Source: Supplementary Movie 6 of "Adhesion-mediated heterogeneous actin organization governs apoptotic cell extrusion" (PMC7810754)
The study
The authors use a UV laser to induce apoptosis in single cells of MDCK (dog kidney epithelial) monolayers, and ask how neighbouring cells use actin structures, cell-cell adhesion and cell-substrate adhesion when a cell dies.

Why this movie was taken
It is part of the traction force experiments on substrates with circular non-adhesive patches of different sizes under the targeted cell. Here the patch is 10 µm across; the white circle probably marks it. Grey is confocal GFP-actin; non-fluorescent cells were usually mixed in as laser targets. Small arrows are traction forces, calculated from bead movements in a soft silicone substrate. Arrow colour is cos(θ), the force direction relative to the patch centre: +1 (red) points towards the centre, -1 (blue) away from it. Single panel; clock from 0 to 108 min, 37 frames, so about 3 min apart. Scale bar 10 µm.

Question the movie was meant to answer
Where, when and in which direction do cells pull on the substrate around a dying cell over a small non-adhesive patch, and what do the neighbouring cells do?

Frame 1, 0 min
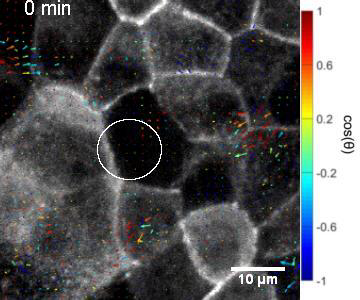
This is a confluent MDCK sheet. Neighbouring cells are joined by cadherin junctions backed by a cortical actomyosin belt, and integrin adhesions below transmit contractile force to the soft silicone. In epithelia generally, a dying cell is squeezed out by two neighbour activities: a contractile actin cable around it, and lamellipodia crawling underneath, which need substrate to grip. The non-adhesive patch removes that grip locally, so the experiment asks whether neighbours can still close the gap and where they then pull.

The sheet is still intact. A cell without GFP-actin, presumably the laser target, keeps a broad, angular outline and touches about five neighbours, with no gap or rounding. It is wider than the patch, so its margins probably still sit on adhesive substrate, while the large neighbour on one side already overlaps the patch edge. GFP-actin marks the neighbours' borders as ordinary junctional cortex. No continuous ring or protrusion has formed, although the target's own actin is invisible here.

Traction is weak over the patch, as expected where integrins cannot bind. Stronger forces lie in separate clusters beneath neighbours and cells further out. Most in the cluster beyond the right-hand neighbour are inward-coded, but the drawn arrows run in several directions, so this looks like baseline contractility rather than a coordinated response.

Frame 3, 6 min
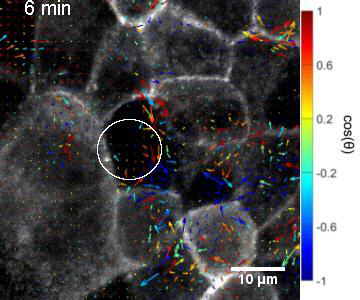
The target cell is losing ground on its off-patch sides, above and to the right. By 6 min its upper margin has already retreated about 1.5 µm with the upper neighbours following, and faint GFP-actin from the right-hand neighbours fills a micrometre or two of its former margin. The neighbours may be sending thin lamellipodia under a shrinking target, using adhesive substrate outside the circle, or may simply be drawn inward as it shrinks. The sheet has also dimmed, so a focal shift may blur the right margin. The large neighbour overlapping the patch has not advanced, as expected if it lacks grip there, though the interval is short.

Traction has risen sharply, already by 3 min, mostly beneath the right-hand and lower-right neighbours. Inward-coded forces now line the patch's upper-right edge, while outward-coded forces dominate just beyond its lower-right edge. However, many arrows do not lie along the direction their colour implies, so the map shows where and when the substrate is loaded better than which way. It cannot yet separate crawling from contraction. Actin brightens at the target's upper corner at 3 min and is dimmer at 6 min; no continuous ring has formed.

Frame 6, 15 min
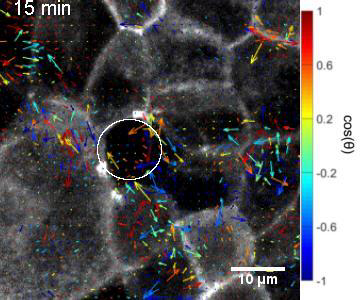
The upper neighbours are now closing in on the dying cell. Between 6 and 15 min the target's GFP-free body loses the part extending above the patch, and its upper margin retreats about 3 µm to the patch edge, a steady pace of roughly 0.3 µm/min, while GFP-actin fills the vacated, adhesive ground. Crawling over that substrate would explain this advance, but pulling by the shrinking target or cortical contraction could contribute. The large left neighbour, already over the patch, gains nothing and its margin even slips back by about 1 µm, consistent with lack of grip.

Neighbours also concentrate actin into compact foci at the upper corner, the left margin and the junction between left and lower neighbours. The upper focus travels with the retreating margin and persists. These foci may be contact points where an actomyosin cable starts to assemble, but they do not yet join into a ring.

Traction has spread beneath the left neighbour's upper lobe with mixed colours and drawn directions. Outward-coded forces persist beyond the patch's lower-right edge and now also appear to its right, while the inward-coded ones along the upper-right edge dwindle. No uniform inward pull has emerged.

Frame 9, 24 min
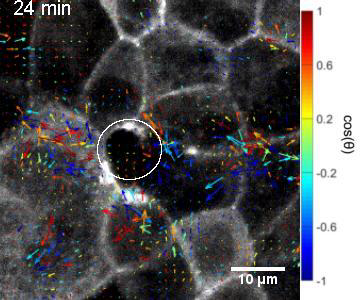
The neighbours are now assembling heterogeneous pieces of a contractile cable around the dying cell. The upper neighbours' compact focus spreads from 18 min into an arc along their margin, and that margin moves about 2.5 µm across the patch edge. The left neighbour's focus lengthens along its margin, and the lower neighbour's becomes a band several micrometres long facing the target. The right side still lacks visible actin, so the ring is incomplete.

The upper margin crosses onto non-adhesive ground without slowing, still at about 0.3 µm/min. If crawling had driven the earlier advance, losing grip should have slowed it, so cable contraction, or pulling by the shrinking target, becomes the better explanation for both stretches. A further focus, at the end of the junction between the two right-hand neighbours, brightens by 21 min and has shifted about 2 µm towards the patch by 24 min, as if that junction is being drawn inward or extended.

Traction over the whole sheet is near its strongest so far, around 21 min. It is mixed: inward-coded along the upper-right edge and in patches beneath the left and lower neighbours, outward-coded across the right and lower right. Because arrows and colours disagree, the outward code alone is weak evidence for crawling. Forces over the patch are weak by 24 min; the larger arrows there earlier were fleeting, probably noise or strain spread through the silicone.

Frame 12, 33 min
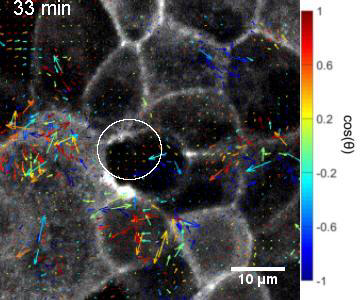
The neighbours are consolidating their actin into a stronger but lopsided cable, so closure is not uniform. By 27 min the lower neighbour's band shortens into a compact focus and jumps 1–2 µm towards the patch. The left neighbour's focus then slides along the margin to meet it, forming a nearly continuous strand by 30–33 min. Such coalescence probably reflects actomyosin contracting across their shared junction. The upper arc advances another 2 µm or so over the patch while becoming dimmer and more diffuse.

From 30 min the right-hand neighbours show a faint curved margin about 3 µm beyond the patch, meeting their junction's actin focus, which creeps only about 1 µm inward. The GFP-free area still reaches that margin, so the right side has gained almost nothing since the first minutes, although it lies on adhesive ground where crawling should be possible.

The main traction site shifts. Outward-coded forces right of the patch weaken several-fold, while the left neighbour's upper lobe becomes the most heavily loaded region, with mixed colours. Forces beneath the lower neighbour are almost all inward-coded at 27 min and mostly so afterwards, but the arrows there run in several directions, so contraction is plausible rather than shown.

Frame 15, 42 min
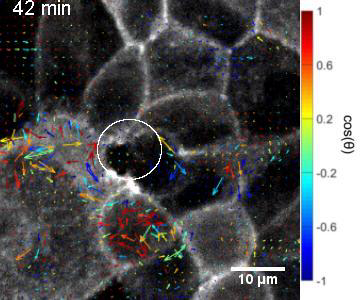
The neighbours on the left and below are now drawing their shared cable over the non-adhesive ground. Their bright strand barely moves until 36 min, then shifts about 1 µm, and by 42 min part of it lies inside the patch edge. The lower neighbour is rounder, its apex still attached to the strand. Advance without underlying grip again favours purse-string contraction, although pulling by the shrinking target would look similar.

The upper margin has nearly stopped, gaining less than 1 µm, and its actin stays diffuse and patchy. The focus on the right-hand junction creeps inward by less than 1 µm, and the margin below it remains faint, so the cable is still lopsided and incomplete.

Traction beneath the left neighbour's upper lobe peaks at 36 min, the strongest of any region, then falls by about a third by 42 min, with mixed colours throughout. Beneath the lower neighbour, mostly inward-coded traction dips to 39 min and roughly doubles at 42 min. This would fit cable tension reaching the substrate through adhesions outside the patch, but the drawn arrows there do not line up towards the patch, so only the loading is clear. Outward-coded forces just right of the patch recover modestly, so residual crawling there remains possible.

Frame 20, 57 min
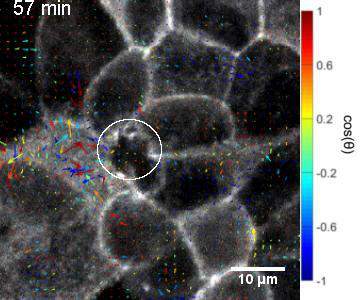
The right-hand neighbours now drive most of the closure. The actin focus ending their shared junction hardly moves until 45 min, then advances about 5 µm, fastest up to 51 min, and enters the patch as the junction behind it straightens and lengthens. By 57 min a faint margin curves from near this tip to the lower neighbour's apex, confining the target's GFP-free area mostly to the patch. Such stretching suggests the junction is pulled inward by cable tension or the shrinking target; crawling may have helped before the patch edge.

The other margins give a little as the right side comes in. The left and lower neighbours' strand dims from 51 min and breaks up, and the lower neighbour's apex rounds back by 1–2 µm. Along the upper margin actin becomes clumpy, and its left part slips back about 1.5 µm after 48 min, so the ring remains uneven and closure is not one-way.

Traction falls to less than half during this fastest advance. Beneath the lower neighbour it drops by 45 min, before its strand dims, so traction and visible cable are not tightly linked. Outward-coded forces right of the patch fade by 51 min, suggesting little crawling traction there, while the left neighbour remains the main loaded cell but declines. A margin that moves fast as the substrate unloads is probably pulled from cell to cell.

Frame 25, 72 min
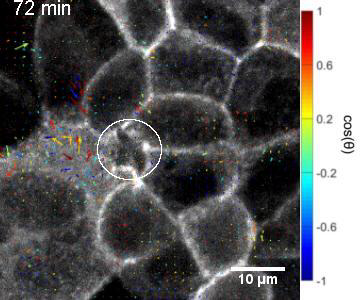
The neighbours have pulled the remaining gap almost wholly onto the non-adhesive patch and are narrowing it there. The GFP-free pocket beyond the patch's lower-right edge shrinks by 63 min and is essentially gone by 66 min, as the lower-right neighbour's margin meets the lower neighbour's apex, which advances about 2 µm towards the patch. From 66 min their contact brightens, and by 72 min a bright actin arc runs from it just inside the patch edge. The strand that broke up earlier has therefore been rebuilt or replaced. The right-hand focus also brightens and moves 1–2 µm further in, its junction still taut, while the upper margin gives back another micrometre.

This advance without grip favours cable contraction, though the target's shrinkage may help. The gap's interior turns greyer by 72 min, perhaps from thin neighbour actin, but focus could contribute.

Traction shows no matching surge. It holds beneath the left neighbour at 60 min, halves by 63 min and keeps weakening, and it stays low elsewhere. Cable tension may now be balanced mainly through cell–cell junctions.

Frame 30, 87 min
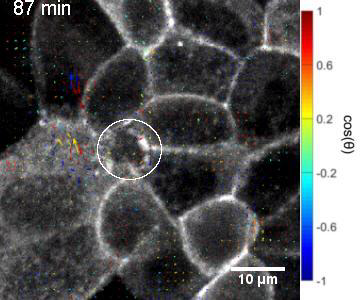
The neighbours are rearranging actin around the gap rather than closing it further. The focus ending the right-hand junction advances by less than 1 µm, but by 87 min it has spread into a bright band a few micrometres long. The lower-right neighbour also strengthens its margin below that focus from 75 min. Meanwhile the contact between the lower neighbours dims by 81 min, the lower neighbour's apex rounds, and the bright lower arc breaks into clumps. The remaining dark pocket becomes rounder, about 5 µm across and no smaller than at 72 min, inside a nearly encircling but fragmented actin ring. Late in the interval the left neighbour's actin over the patch starts to recede, so any gain on the right may be offset there.

This rounding fits tension passing from cell to cell around the margin, while the stall suggests that resistance from the target's remains, or lack of grip, now opposes the cable. Changing focus may alter the ring's apparent continuity.

Traction again shows no coordinated inward pull. Forces beneath the left neighbour fluctuate and weaken overall; inward- and outward-coded forces persist side by side farther away beside the upper-left neighbour, probably local contractility unrelated to closure.

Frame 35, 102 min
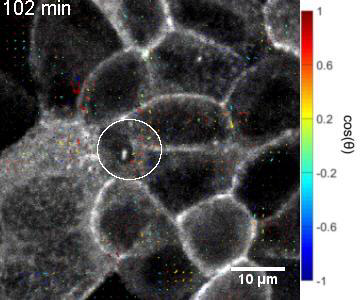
The gap shifts towards the left neighbour instead of closing. The right-hand margin creeps about 2 µm further over the patch by 102 min, but the left neighbour's actin withdraws by about the same distance, back to the patch edge, so the dark pocket moves with them and stays several micrometres wide. The left neighbour's overlap may be slipping off ground it cannot grip, or its cortex may be leaving this plane.

Most of the visible actin cable fades meanwhile. The right-hand band still cups the pocket at 90 min and the lower clumps persist at 93 min, but by 96 min the ring is largely gone, leaving a faint focus at the right-hand junction. Cable disassembly, or a cable rising apically out of the plane as the target is extruded, could both explain this; distant junctions also blur, so focus may contribute.

At 102 min a compact, bright GFP-actin focus appears abruptly inside the pocket. It may be neighbour actin gathering at a final closure point, but a similar bright bar crossed the left neighbour for a single frame at 69 min, which makes passing debris more likely.

The left neighbour's traction is close to zero by 99 min. Small mixed forces over the patch's right side show no coordinated inward pull, and may be noise or strain spread through the silicone.

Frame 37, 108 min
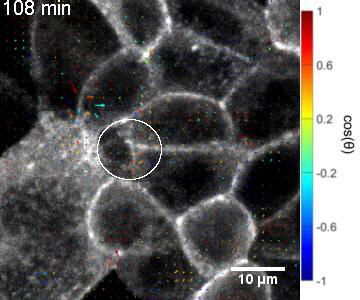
The movie ends with the neighbours still holding an actin-lined margin around a gap that has not visibly sealed in this plane. The bright focus inside the pocket is gone by 105 min, so it was more likely passing debris than a lasting closure point. By 108 min the right-hand junction's tip is sharp again and sits up to 1 µm further in, with faint actin strands running from it along both right-hand neighbours' margins. This return weakens the idea that the cable had been dismantled; focus probably explains part of its earlier loss. The left neighbour gathers actin just outside the patch edge, where its margin withdrew, without advancing again. The pocket, now against that edge, remains about 5 µm wide, no smaller than at 72 min, mottled grey, perhaps with thin neighbour actin or target remains.

Traction is almost gone: a small flicker beneath the left neighbour at 105 min fades by 108 min, and no coordinated pull surrounds the gap. Cable tension borne by junctions remains the likeliest driver over the patch, though these forces do not prove it.

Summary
MDCK neighbours can close around a dying cell by crawling on the substrate or by contracting a shared actomyosin cable that pulls through their junctions. The non-adhesive patch should weaken crawling beneath the target. At 0 min the sheet is intact and traction is modest. By 3–6 min the target shrinks and traction rises beneath several neighbours. The upper margin retreats steadily, about 0.3 µm/min, reaching the patch edge near 15 min and crossing it without slowing by 24 min. From 15 to 42 min actin foci lengthen and merge into a lopsided cable, and the left and lower margins edge over the patch. Between 45 and 57 min the junction between the two right-hand neighbours extends about 5 µm inward, and by 72 min the gap lies almost wholly on the patch. Traction is strongest from about 9 to 36 min and has fallen to about a quarter by 60 min. A fragmented actin ring surrounds a rounder pocket at 87 min. After 72 min closure stalls: the right margin still creeps in, but the left neighbour's actin withdraws, and at 108 min a mottled pocket roughly 5 µm wide remains. Closure is not shown in this plane.

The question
The movie answers where and when better than which way. Neighbours load the substrate mainly outside the patch: first to the right and lower right (3 to 24 min), then beneath the left neighbour's lobe (peak 36 min) and the lower neighbour (27 to 42 min). Outward-coded forces lie right of the patch at 24 min and inward-coded forces dominate beneath the lower neighbour at 42 min, but the drawn arrows do not follow their colour code in this movie, so neither reading is secure. In keratinocyte sheets closing larger non-adherent gaps, forces first point away from the gap and later into it [PMC4309897]; that sequence cannot be tested here. No uniform inward pull forms. The neighbours build an uneven cable and advance over the patch (24, 42, 57 min), the upper margin as fast as on adhesive ground and the right margin fastest as traction falls. This favours purse-string closure, but shrinkage of the target and the lack of a fully adhesive control leave the mechanism unproven.

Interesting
1. The junction between the right-hand neighbours roughly doubles in length, tipped by an actin focus (24 to 108 min). It may be a tension-bearing anchor for the cable. I am sure of the elongation, moderately of the tension. Laser cutting behind the tip, with E-cadherin and vinculin imaging, would test it.

2. The large left neighbour carries most of the traction from about 30 min yet advances little and finally withdraws from the patch (87 to 108 min), while the right-hand pair advances far with little traction during its main advance. Cell size or initial overlap with the patch could divide the work. I am fairly sure of the contrast, less of the withdrawal, which focus could mimic, and unsure of the cause. Shifting the patch relative to the target, with three-dimensional imaging, would test it.

3. The lower neighbour changes from angular to rounded by 42 min, when traction beneath it is strong, and stays rounded after that traction falls. It may have raised its cortical contractility or been reshaped by its neighbours' pull. The rounding is clear, the cause a guess. RhoA and myosin reporters with three-dimensional imaging would separate these from a focus change.

